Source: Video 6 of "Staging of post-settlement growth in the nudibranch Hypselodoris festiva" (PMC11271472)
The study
The authors reared the chromodorid sea slug Hypselodoris festiva from eggs to adults in the laboratory at 22 °C, feeding juveniles the sponge Dysidea sp., and divided growth after settlement into stages using features visible from outside, such as organs and body colour.

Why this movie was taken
It documents the tail region of a living, untreated stage J4 juvenile (this stage is listed at about 42 days after hatching). Single panel, filmed through a stereomicroscope with a colour camera. There is no stain or fluorescent marker: the blue is the animal's own mantle pigment, and the mantle is partly see-through. On-screen labels at the start mark the adult anus (arrow) and the anal papilla (line); they are absent from the last frame. The view appears to be of the posterior end, with the mantle edge at left and bottom, but the exact orientation is not stated. No clock or scale bar is visible in the two frames seen, and frame interval and playback speed are not given.

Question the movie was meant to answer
What, if anything, happens at the labelled anus and papilla during the clip, and do they or the surrounding tissue move or change shape?

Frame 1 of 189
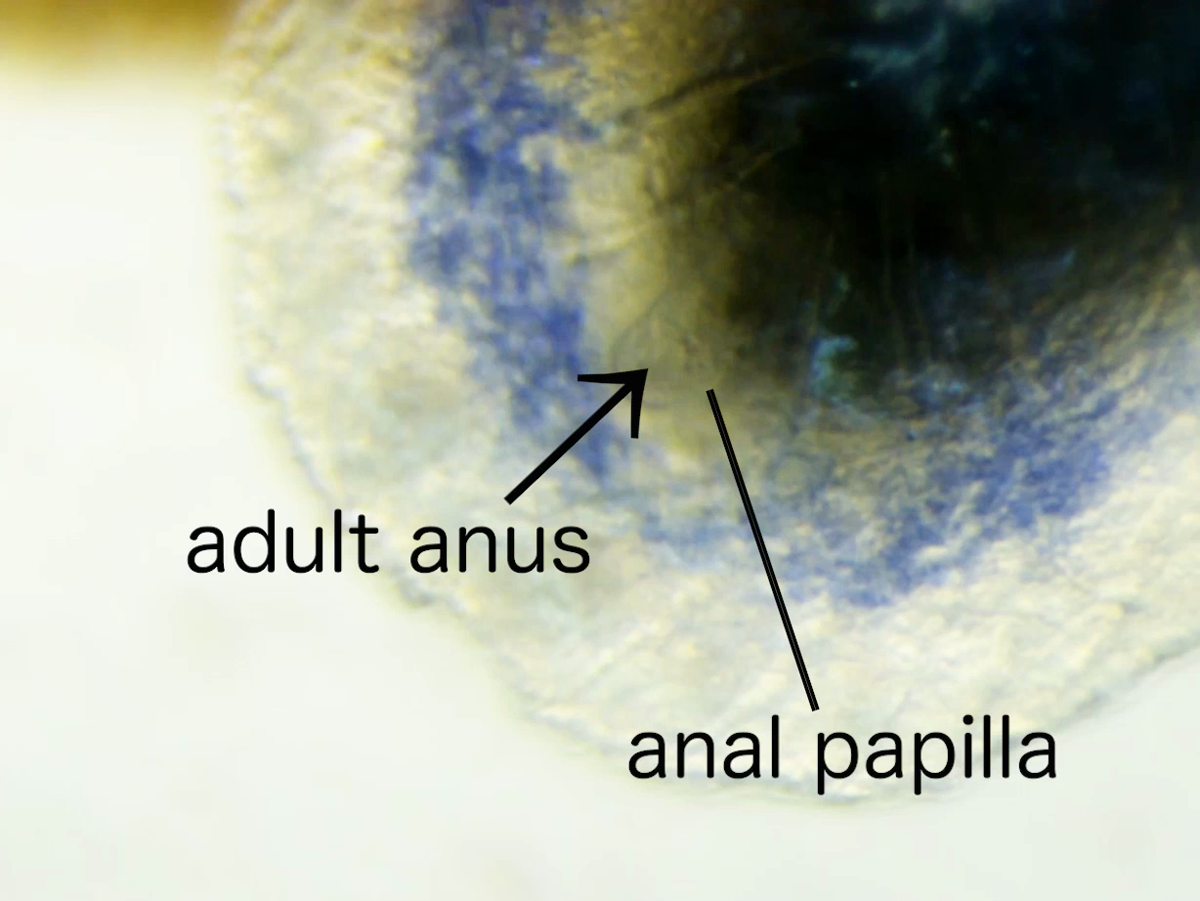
This juvenile's tail holds the exit of its gut. In dorid nudibranchs generally, food is broken down in the stomach and digestive gland, and the intestine carries the waste by cilia and muscle to an anus on the posterior midline of the back. The anus opens on a papilla, a soft muscular mound, and in adult chromodorids the gills ring it. The label "adult anus" implies an opening in its mature position, as distinct from an earlier larval or juvenile one. The clip can therefore test whether this opening behaves as a working outlet, by gaping, contracting or releasing faeces.

At this moment the papilla is a pale, faintly outlined, rounded mound lying between the pigmented mantle band and the dark body core, which is probably digestive gland and other viscera thick enough to block the light. The anus appears closed or nearly so, with no clear gape and no pellet emerging, though the low contrast could hide a narrow slit. No gill branches are recognisable around it. Blue pigment already forms a patchy submarginal band, thinnest just behind the papilla, while the mantle rim outside it remains nearly clear. A single frame cannot show whether the papilla is at rest or between contractions.

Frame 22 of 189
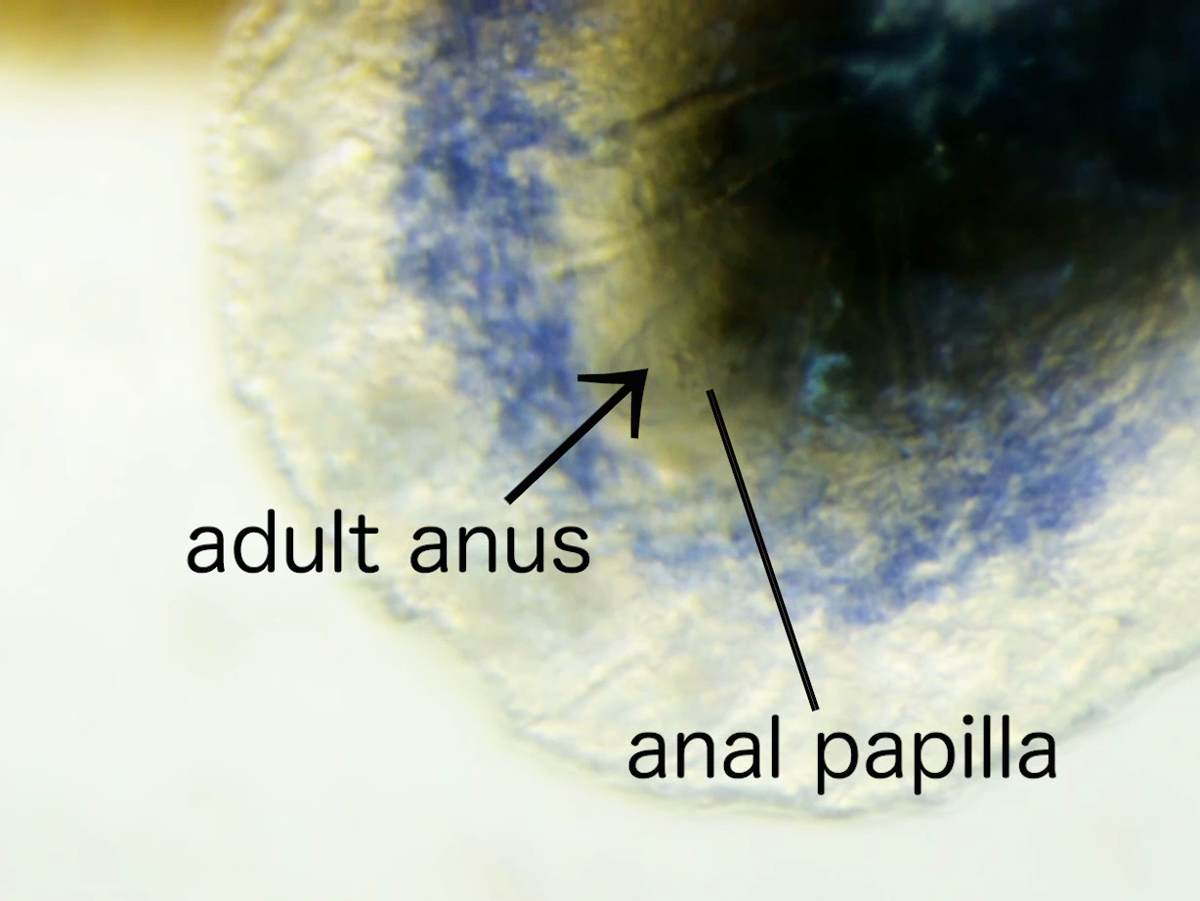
The tail's soft body wall is moving slowly and smoothly while the anus stays apparently closed. The mantle rim, pigment band and skin folds beside the dark core all shift the same way, outward toward the tail margin. Because they move together by only a small fraction of the tail's width, most of this is probably the living animal gliding or easing its tail backward, though stage drift could contribute.

The papilla seems to shift less than the neighbouring band, so the pale strip between them looks slightly wider. If real, this would fit the mantle relaxing and spreading over the viscera: nudibranchs have no shell, and in such animals muscle working against body fluid sets the shape of the skin. A slight tilt of the tail could produce the same effect.

Fine dark specks persist at the papilla, but no gape, pulse or faecal pellet appears, so there is no sign yet of the gut emptying.

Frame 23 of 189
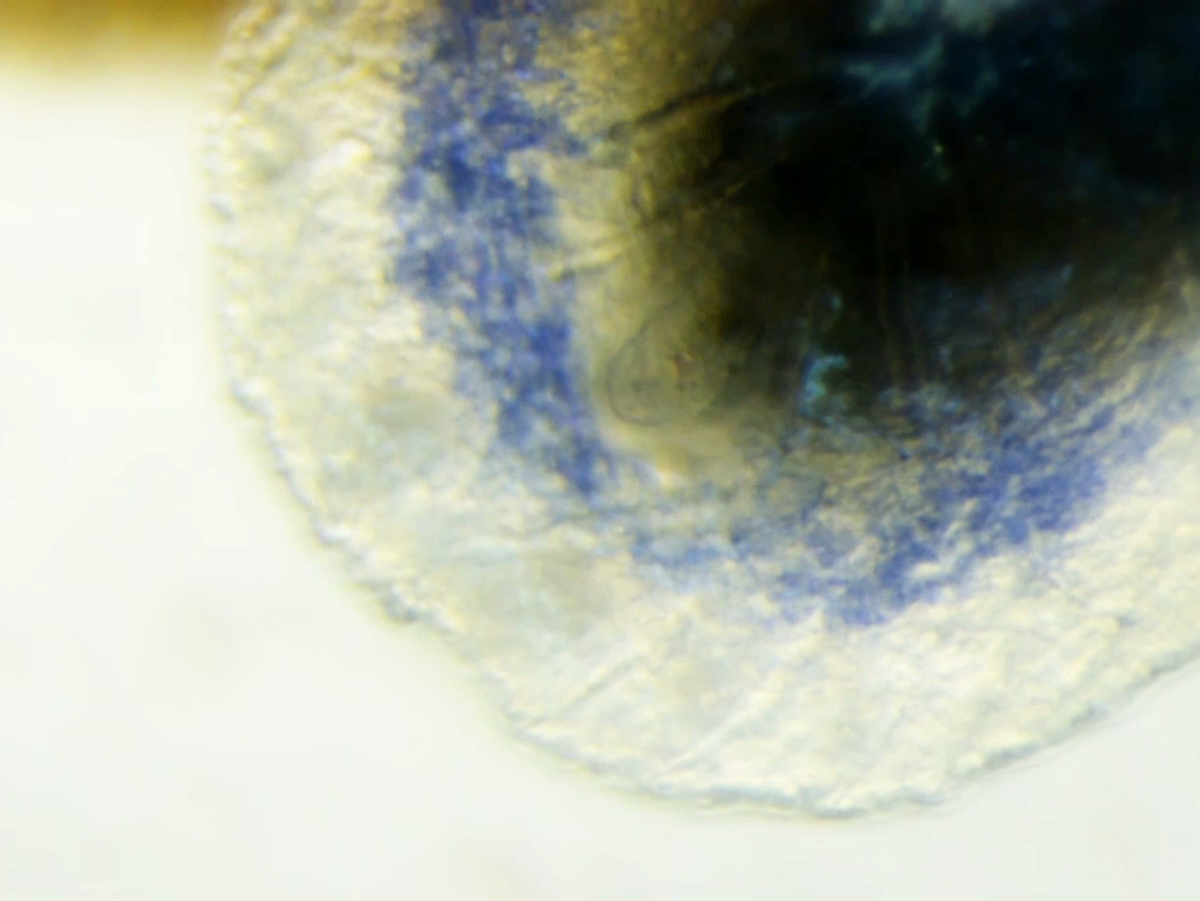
The tail tissue holds still across this single-frame step: the pigment patches, skin folds and mantle margin keep their places, so the apparent change is the labels disappearing, not the animal acting.

With the arrow gone, the anal papilla shows as a rounded, translucent mound with a thin, curved edge on its mantle side, set against the dark viscera. The authors place the adult anus at the tip of the papilla, so the opening should lie on or near that curved edge, where no gap can be made out. A faint, short dark mark lies inside the mound, set back from the edge. It could be waste waiting in the end of the gut, a fold of the gut lining, or a pucker around the opening. The specks deeper in the papilla could be skin folds, pigment or gut contents. The arrowhead partly covered this mound before, so this is the first fair view of it.

No gape or freed waste is visible. A closed outlet is expected between bouts of defecation, when muscle around such openings usually holds them shut, but that muscle cannot be seen here.

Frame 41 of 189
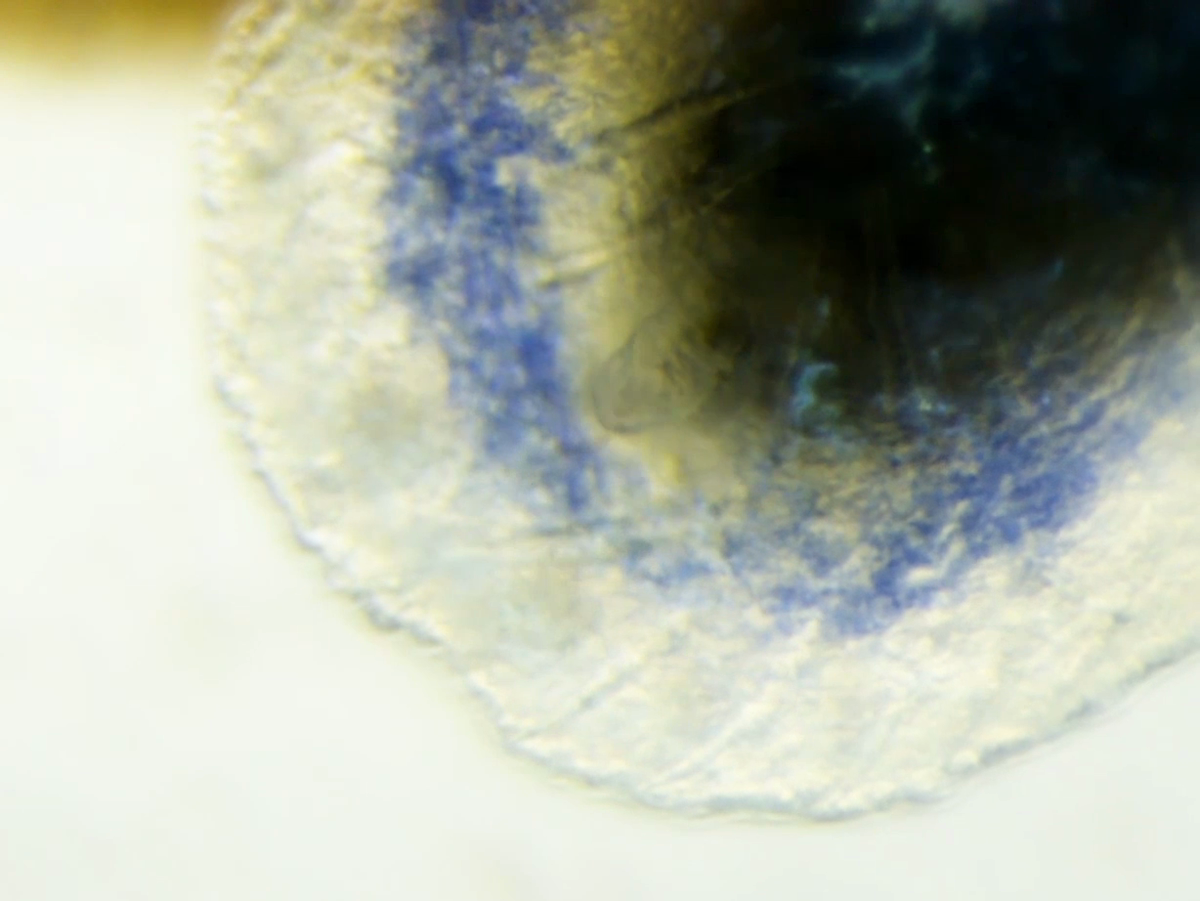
The juvenile starts to defecate at the very end of this interval. For most of it the anal papilla holds a steady, rounded outline with faint dark marks inside, and a dark crease lies along its tip. By frame 40 the crease thickens at one spot, and by 41 the shading inside the tip has cleared while a small brownish smear straddles the rim and reaches toward the pigment band. Waste held just inside the tip is probably passing through the anus here. The tip also looks more tapered and its crease is pulled out of shape, as a soft lip would be while something slides past it. No open lumen can be made out.

The step from held to leaving takes only one or two frames, much faster than the drift of the tail. That speed fits a push from behind, probably by contraction of the last part of the gut or the papilla wall, after the muscle closing the outlet lets go.

The tail meanwhile eases slowly outward. Pigment patches, skin folds and papilla travel together while the blurred amber object outside the animal stays in place, which favours movement of the animal over stage drift. The pale strip beside the papilla does not widen further, so mantle spreading finds no support.

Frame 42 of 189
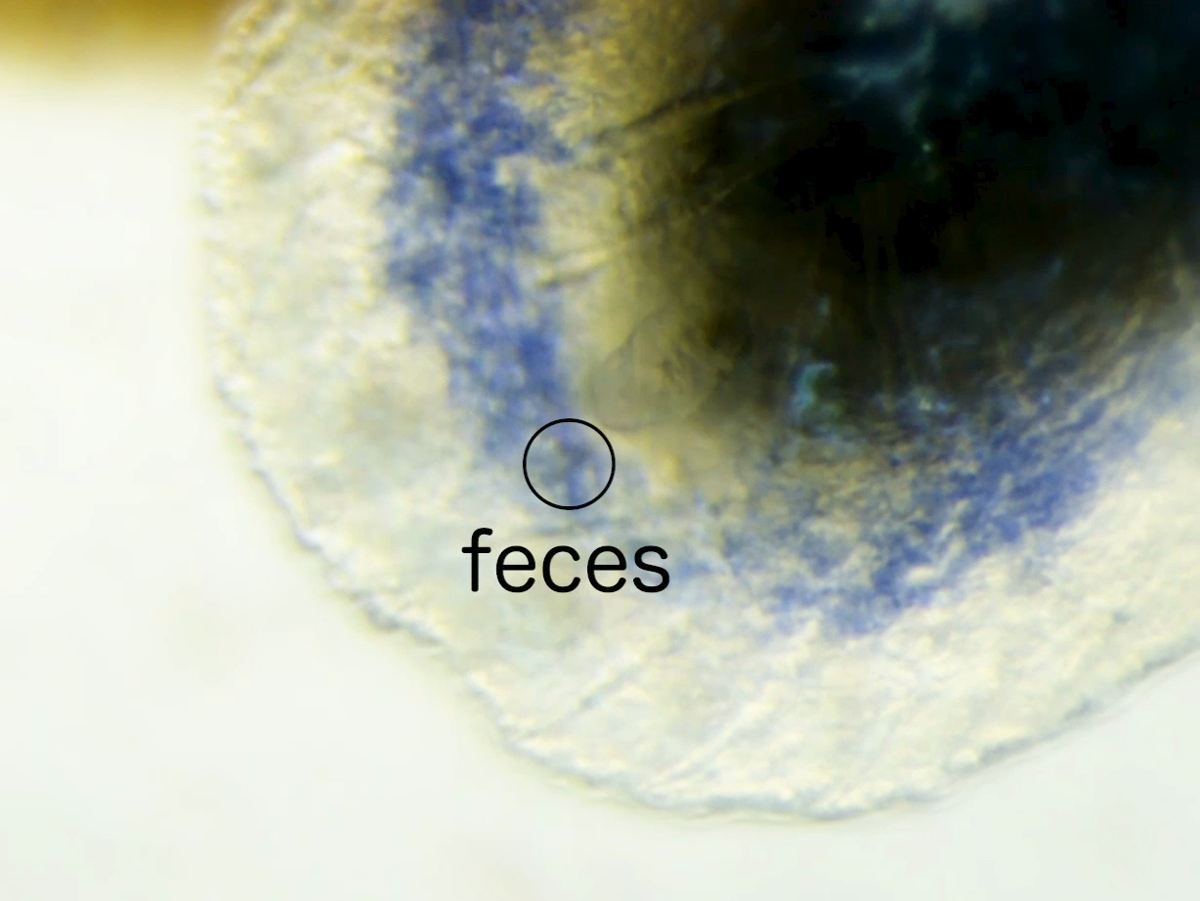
Waste has now left the anus and lies over the mantle pigment just beyond the papilla's tip, inside the authors' circle, so this juvenile's adult anus is already a working outlet. In one frame step the smear that straddled the rim has gone and a greyish, elongated streak has appeared farther out, about a third of a papilla width away, while the pigment patches and skin folds have hardly moved. The streak is therefore loose material and not part of the skin.

It points straight away from the papilla, the direction in which it is travelling. Its soft outline may be loose, mucus-bound waste, as is common in gastropods, or a small plug blurred by its own speed. A small, dark, fixed pigment spot shares the circle and should not be counted as faeces.

The papilla's tip looks emptier and smoother than before, and its outline is softer. This fits an end of the gut that has just delivered its contents and relaxed, although some of the softening could be image compression. No open slit can be seen, so the outlet probably opens only narrowly and briefly.

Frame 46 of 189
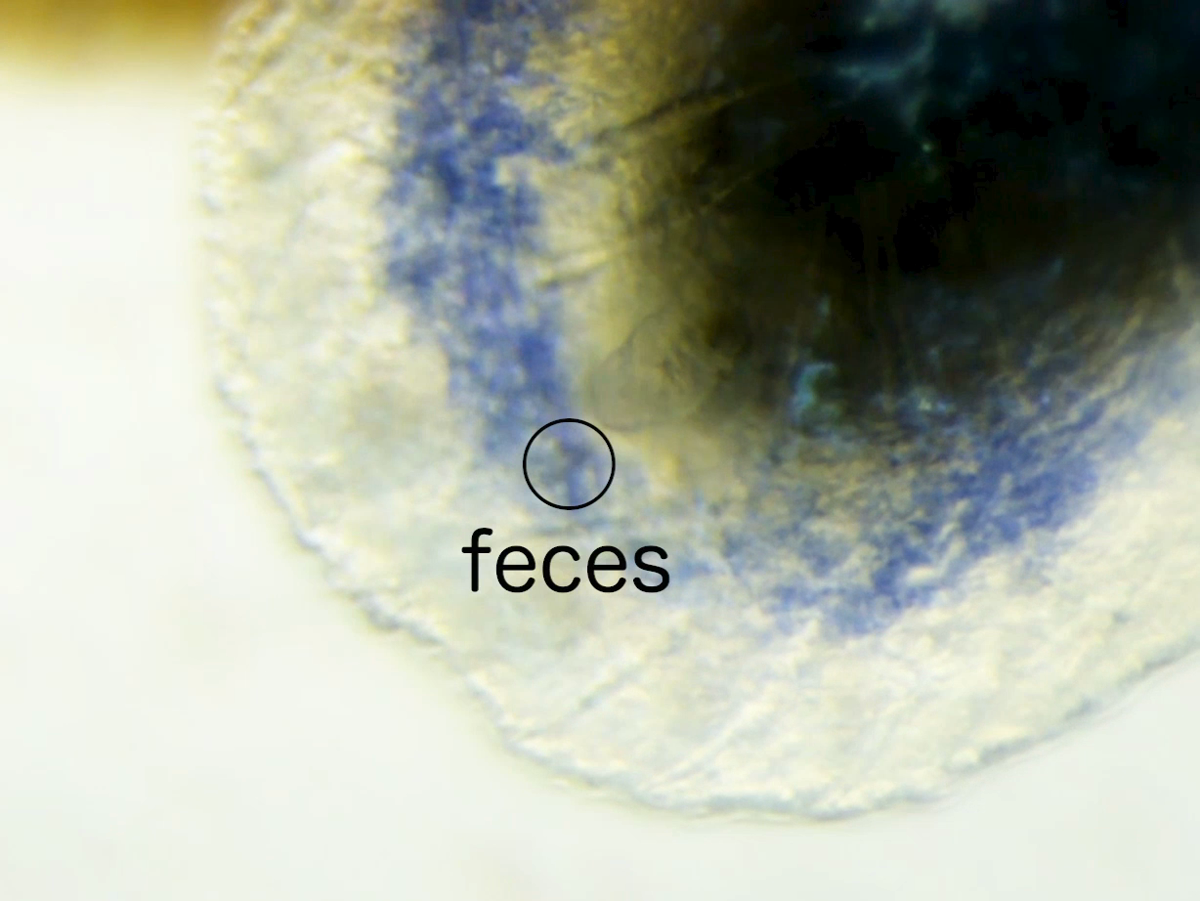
The tail, papilla and faeces are all motionless over these four frame steps because the clip almost certainly holds one picture while the label is shown. Nothing drifts, although the tail had been easing outward until now, and the faecal streak, which had just crossed from the papilla's rim to this spot in a single step, stops dead along with the skin. A real pause of both at once would be unlikely. The stillness says nothing about whether the gut or body-wall muscle is at rest.

The held picture does allow a longer look. Inside the circle, a greyish diagonal streak lies across the pigment band next to a small dark spot. The spot was there before the waste arrived, so it is mantle pigment; the streak was not, so it is the faeces. It is small beside the papilla, thin and partly see-through. That is what loosely packed, mucus-bound remains of a sponge meal might look like, though its composition cannot be read here. The papilla's tip is smooth and free of dark contents, as expected just after it has emptied.

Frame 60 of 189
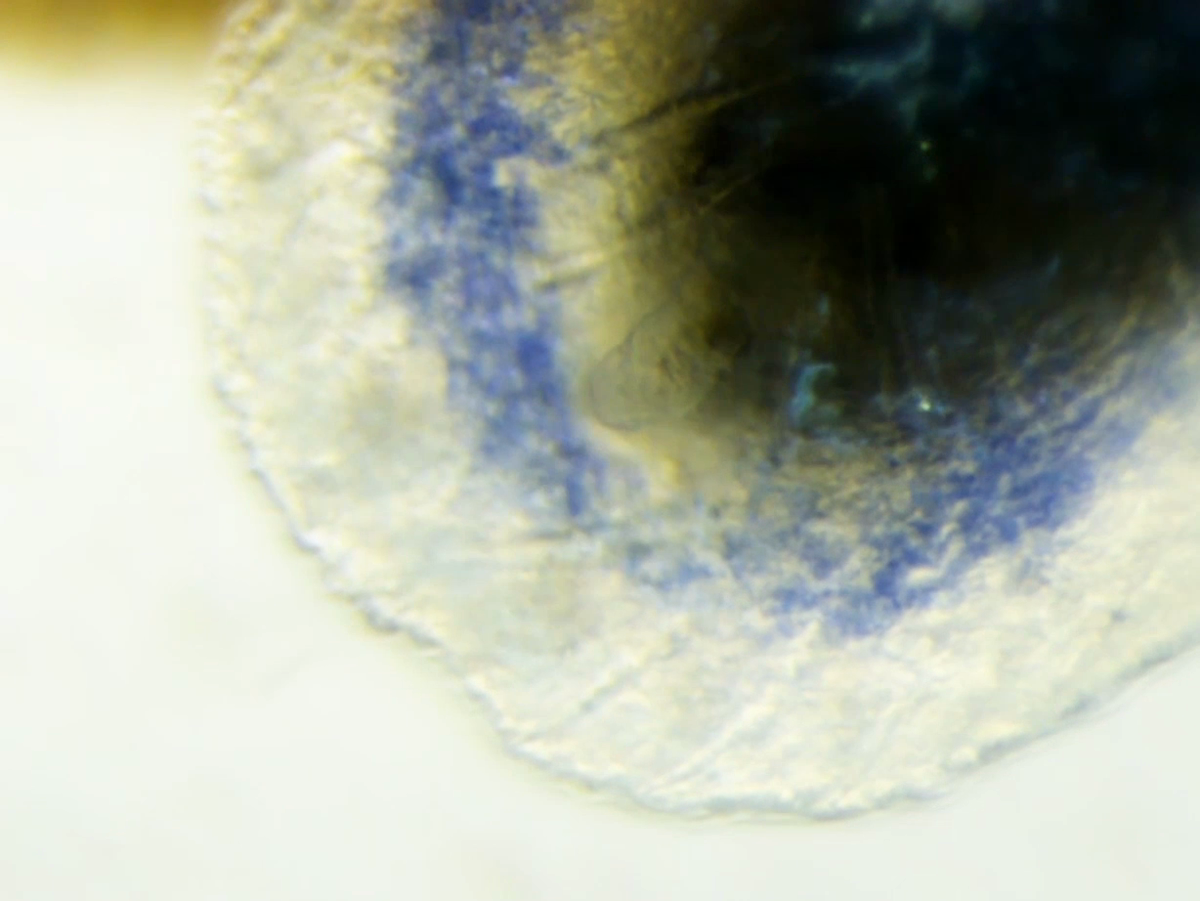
The juvenile's waste has crossed the mantle and entered the water. The picture stays held through 59; when motion resumes at 60 the greyish streak has gone from the circled spot and a faint, elongated streak of the same kind lies just outside the mantle rim, on a straight line from the papilla. The pigment spot inside the circle remains, so only the loose material has left. With the rim smear and the circled streak seen earlier, this gives one expulsion followed from the anus to open water.

The waste has moved more than three papilla widths while the skin moved only a few hundredths of one. The tail's small jump suggests that only a few frames of real time are hidden behind the label. The waste therefore travels much faster than the animal, driven either by the push of the expulsion or by water flowing over the tail, perhaps from surface cilia. Such quick removal would keep faeces away from the gills and skin.

The papilla's tip now has a sharper rim and a smooth, empty-looking interior, as if the lip has closed behind the load, though no opening was resolved.

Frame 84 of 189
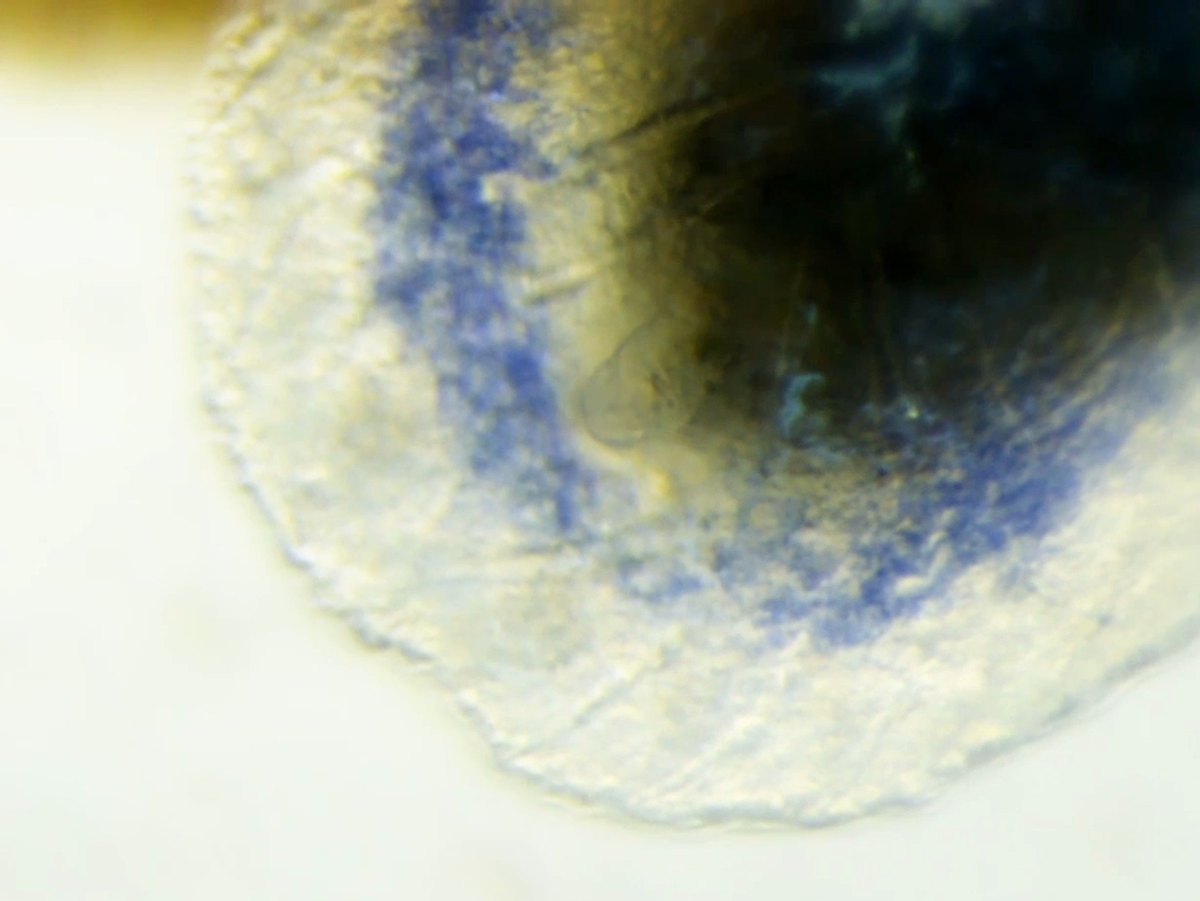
The juvenile is between releases: the waste it expelled drifts out of view while the anal papilla stays shut and smooth at its tip. From 60 to about 65 the faint faecal streak moves farther from the mantle rim through the open water, spreading and fading as it goes, which confirms that it is loose from the animal.

The papilla's tip then shows no dark contents for the rest of the interval. Its edge becomes blunter and more clearly outlined, and the small dark marks on its visceral side stay where they are, so these are probably fixed folds or deeper gut and not waste about to leave. The end of the gut may be relaxed and empty, waiting for the intestine to deliver more. A slight tilt could also bring the papilla's edge into sharper view.

The tail nearly stops at first, until about 70, and then resumes its outward drift. Pigment band and skin move together while the amber object stays in place, again indicating animal movement. Whether the pause belongs to the act of defecation cannot be judged from one event.

